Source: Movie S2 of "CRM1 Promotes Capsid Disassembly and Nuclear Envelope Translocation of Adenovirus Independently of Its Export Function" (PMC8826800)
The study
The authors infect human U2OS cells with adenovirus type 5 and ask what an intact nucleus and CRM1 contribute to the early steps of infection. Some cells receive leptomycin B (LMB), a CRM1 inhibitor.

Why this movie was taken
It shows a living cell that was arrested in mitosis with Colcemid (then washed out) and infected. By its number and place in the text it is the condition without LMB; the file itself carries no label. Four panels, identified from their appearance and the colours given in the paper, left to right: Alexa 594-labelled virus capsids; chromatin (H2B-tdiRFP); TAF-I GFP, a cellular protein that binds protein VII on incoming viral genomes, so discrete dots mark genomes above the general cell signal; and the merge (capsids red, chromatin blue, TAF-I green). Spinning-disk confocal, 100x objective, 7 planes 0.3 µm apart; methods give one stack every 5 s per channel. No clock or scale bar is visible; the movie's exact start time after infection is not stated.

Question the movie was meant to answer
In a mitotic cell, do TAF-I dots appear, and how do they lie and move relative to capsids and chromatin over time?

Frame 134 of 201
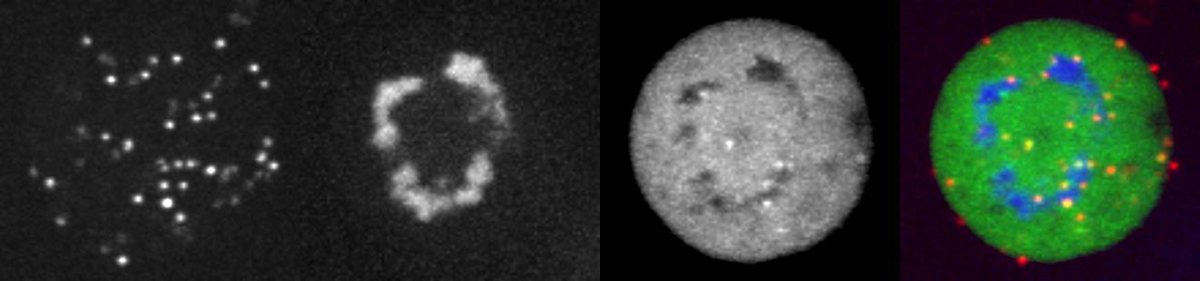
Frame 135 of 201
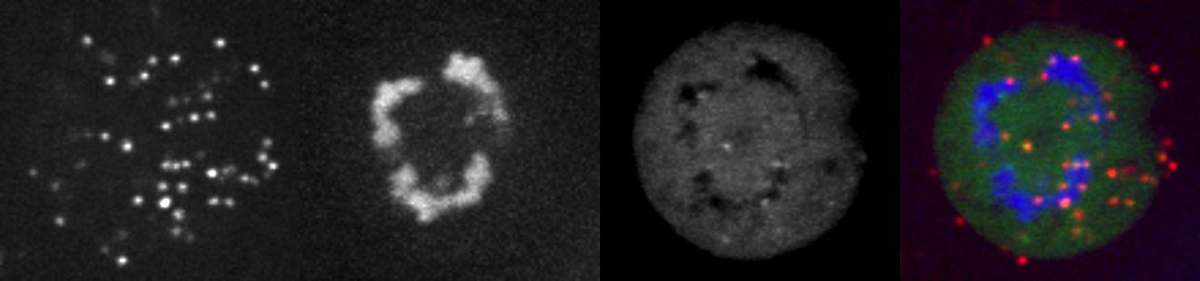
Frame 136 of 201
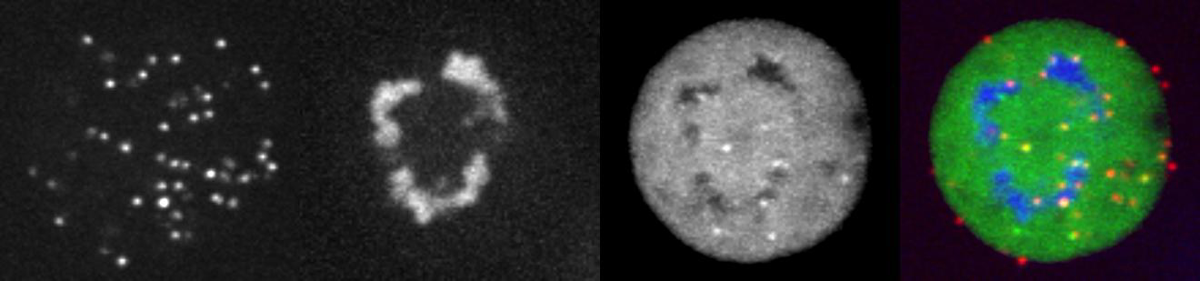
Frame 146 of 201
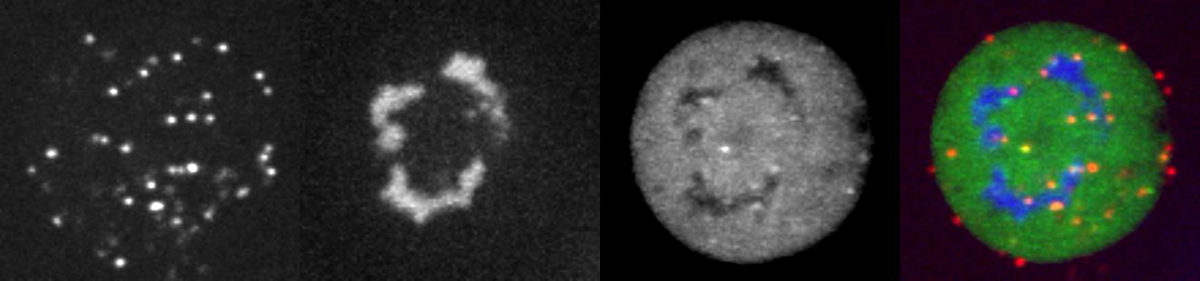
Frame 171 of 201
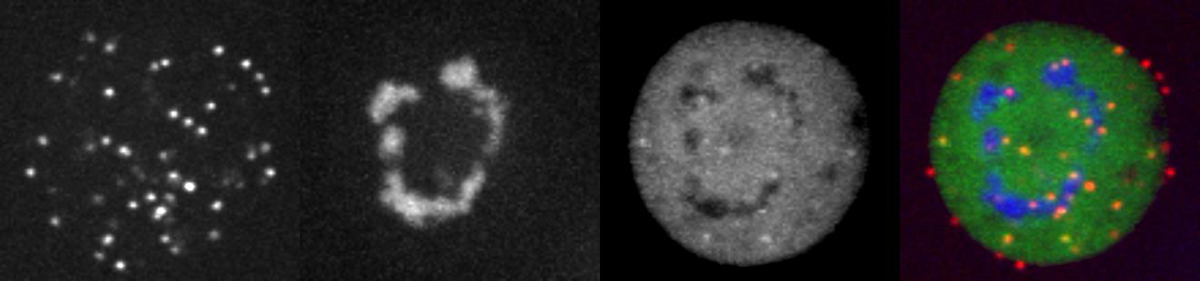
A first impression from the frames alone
A tiny H2B speck inside the ring sits where a stationary capsid sits. Seen in frames: the chromatin close-ups show a small H2B speck, first at the tip of a thin inward strand (132-138), then nearly detached (146, 155, 178). Mapped back to the capsid panel by eye, it falls within a few pixels of a capsid that holds its place on this inner side, a site where TAF-I also appears on and off later. The bright stationary capsid elsewhere inside the ring, which carries a clear TAF-I dot, has no such speck, so simple leakage of capsid dye into the H2B channel is not favoured. Inference: a chromosome arm or fragment may be tethered to an opened particle, both may be held by the same microtubule bundle, or, most speculatively, host H2B may be loading on an exposed genome. The notes describe the limb and the capsid but not this overlap.

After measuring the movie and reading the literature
Opened virus particle moves with a chromosome arm
In one cell held in mitosis, one adenovirus particle with a genome marker sits just beside the tip of a thin chromosome arm and moves with the local chromosome for about five minutes; the histone speck near it is best read as the tip of that arm, not histone loaded on the viral genome.

Two limits come first. All evidence on the speck is from one site in one cell, in maximal projection, so contact in depth is untested. And the speck alone does not follow the capsid in every test: in frames 140-162 their y positions correlate at only 0.18, and frame-to-frame y steps at 0.06.

The cell is in mitosis, its chromosomes in a ring. A thin inward histone strand becomes a nearly separate spot at frames 146-155 and again near 173-182, so the speck is real. It does not coincide with the capsid. Tracked without reference to it, the H2B peak lies on average about 6 px to one side. Panels register to 0-2 px and dye leakage is a few grey levels centred at zero, so neither explains it.

The capsid is not fixed; it wanders more than the other inner capsid, and it moves with the local chromatin. Displacement of the H2B pattern around it correlates with its own at 0.90, or 0.73 with a smaller window. Eleven other chromatin windows at the same times give at most 0.43 and 0.31. These windows include the limb, so they tie the capsid to local chromatin rather than to the speck alone. TAF-I marks the particle in 83 of 85 frames and is centred on the capsid.

The speck looks like an arm tip: joined to the limb in many frames, growing from a bulge present before the capsid appears, and no brighter than two inward knobs elsewhere that have no capsid within about 15 px. Host histone loading is not supported, since the histone maximum is off the genome marker and the other bright TAF-I-positive inner capsid has almost no H2B.

I commit to a partly opened capsid docked beside an ordinary chromosome arm (about 0.8). A shared microtubule bundle stays the main rival: staining showed none for at least 2 h, but the movie begins then, and the authors do not exclude residual microtubules.

Co-movement is common in S2, 11 of 14 near-chromatin tracks above the time-matched null, and weaker in the LMB movie, 15 of 27. My first null was not time-matched and overstated this.

The paper already reports that several TAF-I-positive capsids have restricted mobility and associate with chromatin, with or without LMB, and shows this cell in Fig. 7D at another site. Viral docking on mitotic chromosomes is known elsewhere (PMC3531515). What remains is a measurement and the removal of an exotic reading.

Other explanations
(1) Common microtubule bundle holding capsid and arm: about 0.13. For: capsids sometimes line up beside the strand; the authors write they 'cannot exclude' residual microtubules, and cite earlier CRM1-dependent association of adenovirus with spindle microtubules in mitosis. Against: the paper's tubulin staining showed no intact microtubules for at least 2 h, but the movie starts at about 120 min, so this does not cover it. No test possible here.
(2) Chance projection plus shared motion: about 0.04. For: shared motion is real; time-matched nulls are above zero (S2 median 0.16, S3 0.30). Against: the focal capsid exceeds all 11 same-time windows.
(3) Host H2B loaded on the exposed genome: about 0.02. For: TAF-I present, proximity, some H2B (66) at the capsid. Against: H2B maximum is off the coincident capsid/TAF-I dot; speck H2B (95) is like capsid-free knobs (100, 116); the other bright TAF-I-positive inner capsid has about 42 against 38-41 around it. A little under the arm's blur is not excluded.
(4) Bleed-through: about 0.01. It exists but is 0.6-2.5 grey levels, centred at zero, against roughly 50 for the speck.
(5) A broken chromosome fragment instead of an arm: a variant of the best explanation, not separable in projection.

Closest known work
PMC8826800 (source, opened) is nearest: same association of TAF-I-positive capsids and genomes with mitotic chromatin, same cell. Left as new: only the measured co-movement and the reading of this speck as an arm tip. PMC3531515 (opened, passages): MLV pre-integration complexes dock on mitotic chromosomes, live with RFP-H2A; a retrovirus with a known tether (p12), and capsid dissociates, whereas here the capsid label stays and the tether is unknown. PMC4557953 (opened, no match for mitosis, mitotic or chromosome): method for seeing incoming adenovirus chromatin. Abstracts only, not opened: PMC5412989, PMC9868124 (papillomavirus L2 tethering), PMC7561393, PMC7527735, PMC2660980 (viral genome tethering in mitosis), PMC11343217/PMC12393724 (H3.3 on incoming HSV-1 genomes).

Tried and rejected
A check co-movement was circular (H2B peak chosen by position relative to capsid); dropped. A check's null was not matched in time and so did not remove shared cell motion; it gave 95th percentiles of 0.33 and 0.30, which are too low. A check replaces it and raises them to 0.43 (S2) and 0.51 (S3), using windows more than 50 px apart; with all windows they are 0.67 and 0.58, because neighbouring windows share chromatin. Hence the S3 claim is cut to 15 of 27. Misregistration and bleed-through rejected. Capsid pulling the arm out: not favoured, bulge precedes it. A check failed on a software argument. Frame 135 (dim TAF-I) left out of TAF-I statistics.

